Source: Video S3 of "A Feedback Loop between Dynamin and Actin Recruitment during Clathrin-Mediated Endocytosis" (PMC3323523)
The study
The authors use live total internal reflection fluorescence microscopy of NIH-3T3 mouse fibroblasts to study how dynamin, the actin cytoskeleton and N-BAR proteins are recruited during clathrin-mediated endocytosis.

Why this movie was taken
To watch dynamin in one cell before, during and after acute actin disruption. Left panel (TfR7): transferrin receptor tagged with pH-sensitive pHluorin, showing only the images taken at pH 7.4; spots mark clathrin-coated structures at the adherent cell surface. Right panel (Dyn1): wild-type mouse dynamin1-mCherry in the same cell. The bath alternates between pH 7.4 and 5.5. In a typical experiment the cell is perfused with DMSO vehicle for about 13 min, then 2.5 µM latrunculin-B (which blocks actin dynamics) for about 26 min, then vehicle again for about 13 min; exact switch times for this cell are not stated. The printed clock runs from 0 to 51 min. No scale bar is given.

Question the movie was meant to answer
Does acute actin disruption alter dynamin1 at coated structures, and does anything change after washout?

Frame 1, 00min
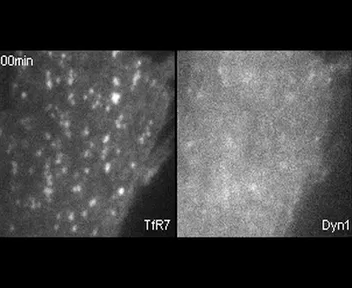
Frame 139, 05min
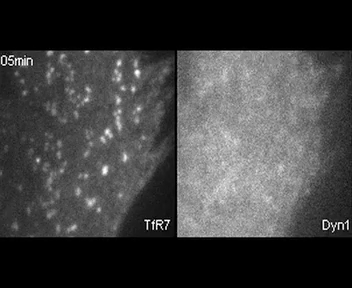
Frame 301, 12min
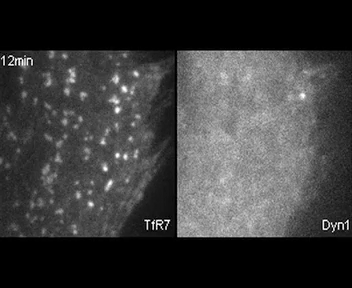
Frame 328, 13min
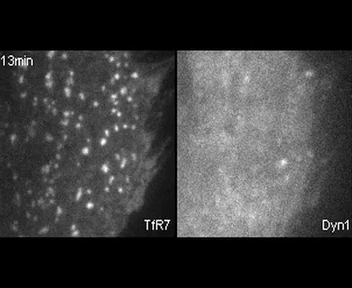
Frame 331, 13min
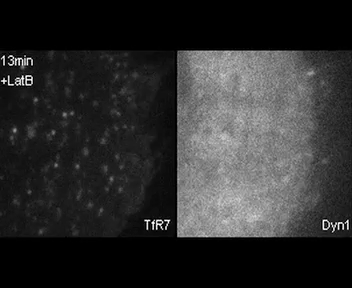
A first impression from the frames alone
The large drug-period structures grow at sites already used from the first minute, and the sites outlast drug and washout. Seen: receptor clusters recur at nearly the same two positions in essentially every sampled view from 0 to 51 min, although their brightness, number and shape keep changing. In vehicle they look like ordinary changing clusters (two close sites at 0-13 min). In latrunculin-B they enlarge, and after washout they split and regrow in place. So the lone cluster that strengthens in the drug is not a newly chosen site. Inference: actin loss enlarges structures at existing hot spots, while something latrunculin-resistant sets position (long-lived clathrin lattice, integrin adhesion, substrate contact or lipid/adaptor domain). This sharpens the earlier dense-patch hot spot to single sites. Clathrin hot spots and plaques are known; the possible novelty is that they predict which structures swell when actin is lost.

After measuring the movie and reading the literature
Receptor clusters keep their places without actin
In one mouse cell, two patches of membrane held receptor clusters before, during and after actin was disrupted, and the biggest clusters in the drug mostly sat on already busy patches, but busy patches were not shown to grow more because of the drug, and such freezing in place was already described in 2009.

Three needed tests are missing: an equally long drug-free recording, a clathrin or integrin label, and a vehicle-to-vehicle control for the size-history relation. What follows is therefore about place, not cause.

In this one cell, both named sites kept their receptor clusters. After correcting up to three pixels of drift, each stayed in the brightest tenth of spot contrast throughout the 431 kept frames, without gaps. They are not unusual: 25 places stayed occupied in all ten time blocks, against about five after random shifts. The vehicle map resembles the late-drug map (0.48) and the washout map (0.47), and the resemblance vanishes at eight-pixel shifts. It fades with time: first and last image blocks correlate at only 0.23.

Among 63 late-drug structures, the largest quarter had prior occupancy 0.57, the rest 0.27, and shifted positions 0.10. The relation recurs in all three other TfR7 movies, one cell each (rho 0.75, 0.58, 0.47). S2, showing internalised receptor, is weak.

Growth is the weaker half. One of the two sites grew modestly, after an initial dip; the central one did not clearly grow. The lower site's pair partner was nearly absent in early vehicle. Four of the 25 largest drug structures had almost no vehicle occupancy at their peak, and among 82 structures the little-used places gained most, though selection favours that result.

The proposed novelty was that history predicts swelling when actin is lost. Prior occupancy at gain pixels (0.225 early, 0.182 late) beats shifted positions (0.10). But the vehicle control is 0.175; only the early, unnormalised value exceeds it, and normalised gains fall below it. Losses are enriched more strongly still. Drug-specific selection is not shown.

Short-lag image similarity rose in drug, from about 0.55 to about 0.8, and fell after washout, with the same direction in S4-S6.

The likeliest reading, inferred, is that existing coated structures survive and sit still because they finish less often. The source paper reports fewer nucleations, fewer terminal events, and larger, more stable structures hosting scission. Not everything fits: structure counts rose in S4-S6, whereas the paper reports fewer coated structures. The nearest paper, PMC2731173, reports plaques that 'continue to accumulate, but they freeze in place' in latrunculin A; scission hot spots are in PMC3062526. What remains new is only the numerical carry-over from vehicle to washout. Persistence is real, known in kind, and of low interest.

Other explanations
(1) History specifically selects what swells when actin is lost (first reader's novelty): about 5%. For: top-5% gain pixels had prior occupancy 0.225 early and 0.182 late in drug, above the shifted null (0.10, SD 0.026); the early raw value exceeds the vehicle-vehicle control (0.175). Against: late drug matches that control; normalised gains are 0.154 and 0.135, below it; drug-drug is 0.20; top losses are more enriched at occupied pixels (0.315-0.378). Occupancy adds nothing positive beyond baseline size (partial r -0.19, -0.18, p 0.11; drug-drug -0.36, p 0.003; drug-washout +0.17, p 0.15). 
(2) A separate latrunculin-resistant positional cue (integrin, substrate contact, lipid or adaptor domain): about 15%. Not testable here: the sites never empty, so a surviving coat explains the same data. 
(3) Fixed membrane-substrate contact or illumination pattern: about 5% as main cause. Against: small spots appear and disappear individually, and correlations vanish by 8 px. Contact patterns do change in S5 and S6 and may contribute there. 
(4) Unrelated clusters drifting through: under 5%; kymograph tracks are near-continuous, though the lower one wanders in vehicle. 
(5) Brightness rise taken for enlargement: contributes; spot-contrast SD 13 in vehicle, 17 in drug, 20 in washout.

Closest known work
Nearest: PMC2731173 (opened by passages). Swiss 3T3, clathrin-DsRed, latrunculin A: existing plaques become stationary, lifetimes over 20 min, 'continue to accumulate, but they freeze in place and do not bud'; hot spots of successive pits described. Same: existing structures stay put and can keep growing without actin. Differs: clathrin not TfR, latrunculin A, no washout or site-history statistic in the passages read, and new plaques stop forming. 
PMC3062526 (opened): same NIH-3T3 assay; scission events cluster at 'hot spots', and CCSs can persist after scission. No latrunculin site mapping in the passages. 
PMC5511353 (opened): plaques do not dissolve, and increase, in latrunculin A. Population comparison. 
PMC3323523 (source, opened). 
PMC6148028 and PMC10225744 (abstracts only): integrin alpha-v beta-5 plaques and reticular adhesions; leads for a positional cue. 
Left as new: only the numerical carry-over of single-site occupancy from vehicle through drug to washout.

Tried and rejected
Growth v prior occupancy at structure level gave rho about -0.5 in drug, vehicle and later comparisons alike; choosing peaks from both epochs plus regression to the mean pushes this negative, so it is read as neither support nor a drug effect. Percentiles of an 8-px disc saturate (1.0 at many places) and were replaced by shift nulls. First registration run crashed and was redone. Saturation: up to 1% of pixels reach 250, in washout, so brightness maxima are lower bounds. No duplicate kept frames; one abrupt jump at kept frame 109, the drug switch. Not run: vehicle-to-vehicle control of the size-history relation, gain maps in S4-S6, any drug-free movie.

